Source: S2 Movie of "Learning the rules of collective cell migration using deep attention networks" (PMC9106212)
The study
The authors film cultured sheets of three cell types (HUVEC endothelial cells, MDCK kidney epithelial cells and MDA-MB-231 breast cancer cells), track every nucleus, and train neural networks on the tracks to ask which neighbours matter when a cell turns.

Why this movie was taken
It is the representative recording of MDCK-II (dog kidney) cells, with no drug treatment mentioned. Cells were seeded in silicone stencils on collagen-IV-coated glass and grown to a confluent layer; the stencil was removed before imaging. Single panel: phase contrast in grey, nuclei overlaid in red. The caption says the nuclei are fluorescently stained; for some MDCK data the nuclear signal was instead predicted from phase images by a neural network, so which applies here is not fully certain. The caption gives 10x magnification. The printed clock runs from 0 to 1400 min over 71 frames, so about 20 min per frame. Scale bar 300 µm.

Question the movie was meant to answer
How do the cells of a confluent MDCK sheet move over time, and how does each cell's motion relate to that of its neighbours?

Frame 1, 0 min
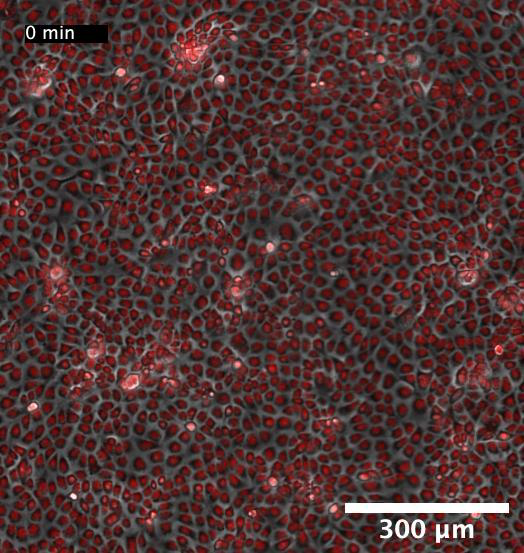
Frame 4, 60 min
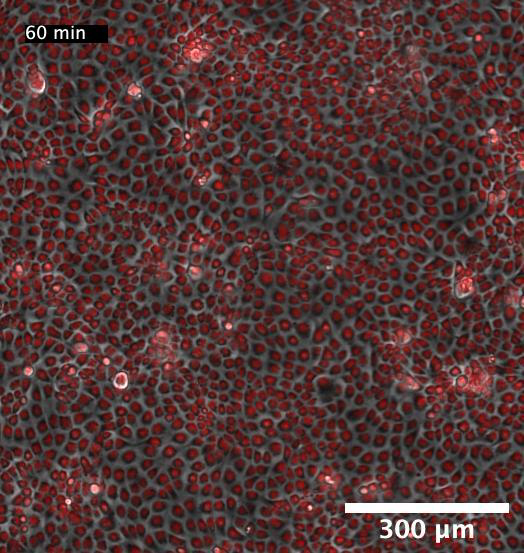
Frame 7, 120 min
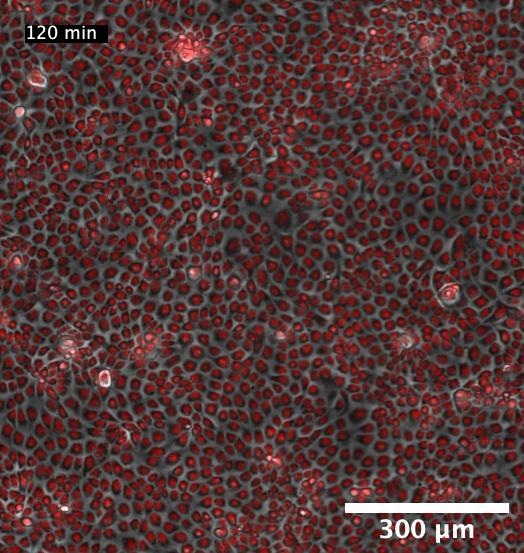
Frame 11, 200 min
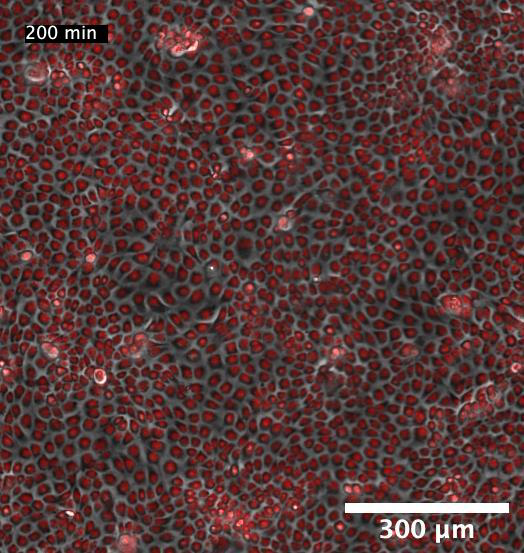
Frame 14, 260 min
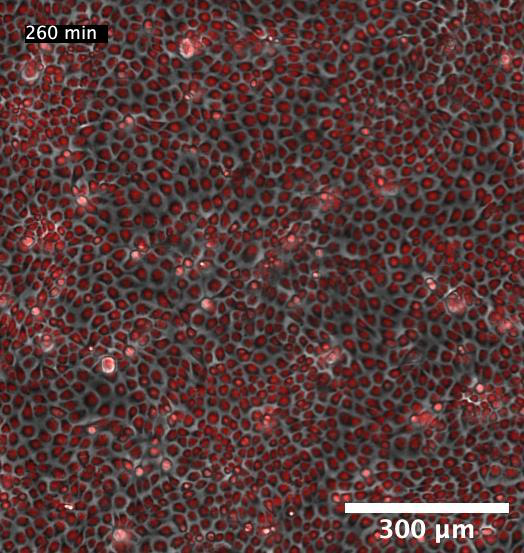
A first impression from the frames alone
A site stays pinned for 23 h while the sheet flows past it. Seen: a raised clump at 0 min, a compact body at about 260-440 min, an elongated streak at about 560-680 min and a small bright round cell from about 820 min all occupy nearly the same spot (within about 30 µm). Other raised bodies travel more than 100 µm. The body changes shape and size but hardly moves, which also argues against stage drift as the source of the flow. Inference: something beneath or within it is anchored, such as a matrix defect, debris or an unusually strong adhesion. Successive cells may collect there and be lost. A mitotic cell cannot explain this duration. Continuity as one structure is likely but not proven.

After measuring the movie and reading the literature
One spot stays fixed while the sheet flows
At one site in one moving sheet of dog kidney cells, a bright body shifts about 25 µm and then stays locked in place for about 22 hours while nearby cells keep flowing past; what holds it is not known.

One site in one tissue is the whole sample. Nothing under the sheet was imaged, so what holds the body is untested.

What is seen is solid. Averaging the film blurs the flowing cells away and leaves one dominant bright point, at contrast 19.7 against 4.7 for the next. From frame 56, nine of nine other bright bodies that could be followed moved 47-81 µm in four hours, and this one moved 2 µm; from frame 39, ten of eleven others moved 44-100 µm, and one moved only 3 µm. Flow in the surrounding annulus is directional, about 260 µm net, while the whole-field mean is near zero, so stage drift and a still vortex centre do not explain it.

The first description needs correcting. The body is not at one point for 23 h. It starts about 25 µm lower, shifts upward, and is locked from about frame 41. In the first four hours it does not stand out, and other sites stay fixed for parts of the film. Crops show a continuous body passing from oval to streak to small core, but before about frame 13 it is a clump and identity is weak. Granular material separates from it around frames 33-41; that cells collect and are lost there is inference.

S4 is the same tissue, ten frames later. It is no repeat, but shows the lock lasting to S4 frame 97, about 22 h in all, while neighbours still move 15-20 µm/h. Afterwards the site becomes a ring in a jammed sheet, where many places are fixed. In HUVEC film S1 a fixed speck never changes shape; the MDCK body does, so a mark on the optics is unlikely.

I favour a passive anchor, debris or a coating fault, at about 0.65. The early shift speaks against a rigid fault and leaves a strongly attached living cell as a rival. The red signal cannot decide: S2 matches the set whose nuclei were predicted from 4x phase images, so its caption is very probably wrong. A tail following the flow, and slowing at a distance, were tested and not established.

The text and figures I opened do not mention the site; Figs 2, 4 and most supplementary figures were not opened. The nearest paper opened places MDCK domes with non-adhesive spots. What remains new is one unplanned case: real, but modest.

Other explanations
(a) Abnormally adherent living cell or group: about 0.17. For: nucleus-sized core, creep before locking, stretched cells beside it at frames 69-71 (by eye). Against: very bright, and the red inside it is very probably network-predicted, so not evidence of DNA. (b) Mark on glass or optics not touching cells: about 0.03. Against: it changes shape and shifts 25 µm; the S1 speck shows what such a mark looks like. (c) Different bodies at one place by chance: about 0.1 over the whole film. Crops look continuous for frames 13-71, but identity is weak in frames 1-12. (d) Stage drift: excluded, the whole-field mean is near zero. (e) Vortex centre or stagnation point: about 0.05. Annulus flow is directional (net about 260 µm). (f) Fluid dome: plausible only for the late S4 ring, and not tested.

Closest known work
PMC10690596 (opened) is nearest: MDCK domes sited by 95 µm non-adhesive circles on glass. Same: a local substrate feature fixes where a raised MDCK structure sits. Differs: designed pattern, mature domes, no sheet flowing past in the passages read. PMC7802935 (opened): predicting nuclei from 4x phase; bears only on the red channel. PMC3591275 and PMC4831833 (search openings only, not opened): confluent or confined monolayer motion, no fixed body mentioned. From memory, not retrieved: epithelial sheets migrating round made obstacles or non-adhesive islands; a lead only. What is left as new: one unplanned fixed body in a flowing MDCK sheet, with its sequence of shapes. Eight searches of titles and abstracts found no such report, which is weak evidence because such nuisances are rarely named there.

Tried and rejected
Tail follows the flow past the body: not supported. Mean cosine at best 0.13, circular-shift p=0.15 (all frames); 0.19, p=0.57 (frames 25-70). A demeaned version gave 0.28 with 0 of 61 shifts as high, but both series share slow trends and lags were scanned, so it is not counted; body-axis alignment p=0.25. An earlier lag scan gave correlations up to 0.58 in y and 0.38 in x with the same weakness. Slow zone: the centre window moves at 0.44 of its annulus (lowest of 323 controls 0.73), but the body fills it. Windows 28-55 µm out move at 16.9 µm/h against about 21 far away, not tested against controls; beyond 55 µm speed is normal. Late S4 fixity is not specific: after frame 120 many sites score 0.90-1.00 and this one 0.95. The a check tracker jumped and was replaced in a check. A check printed nothing.

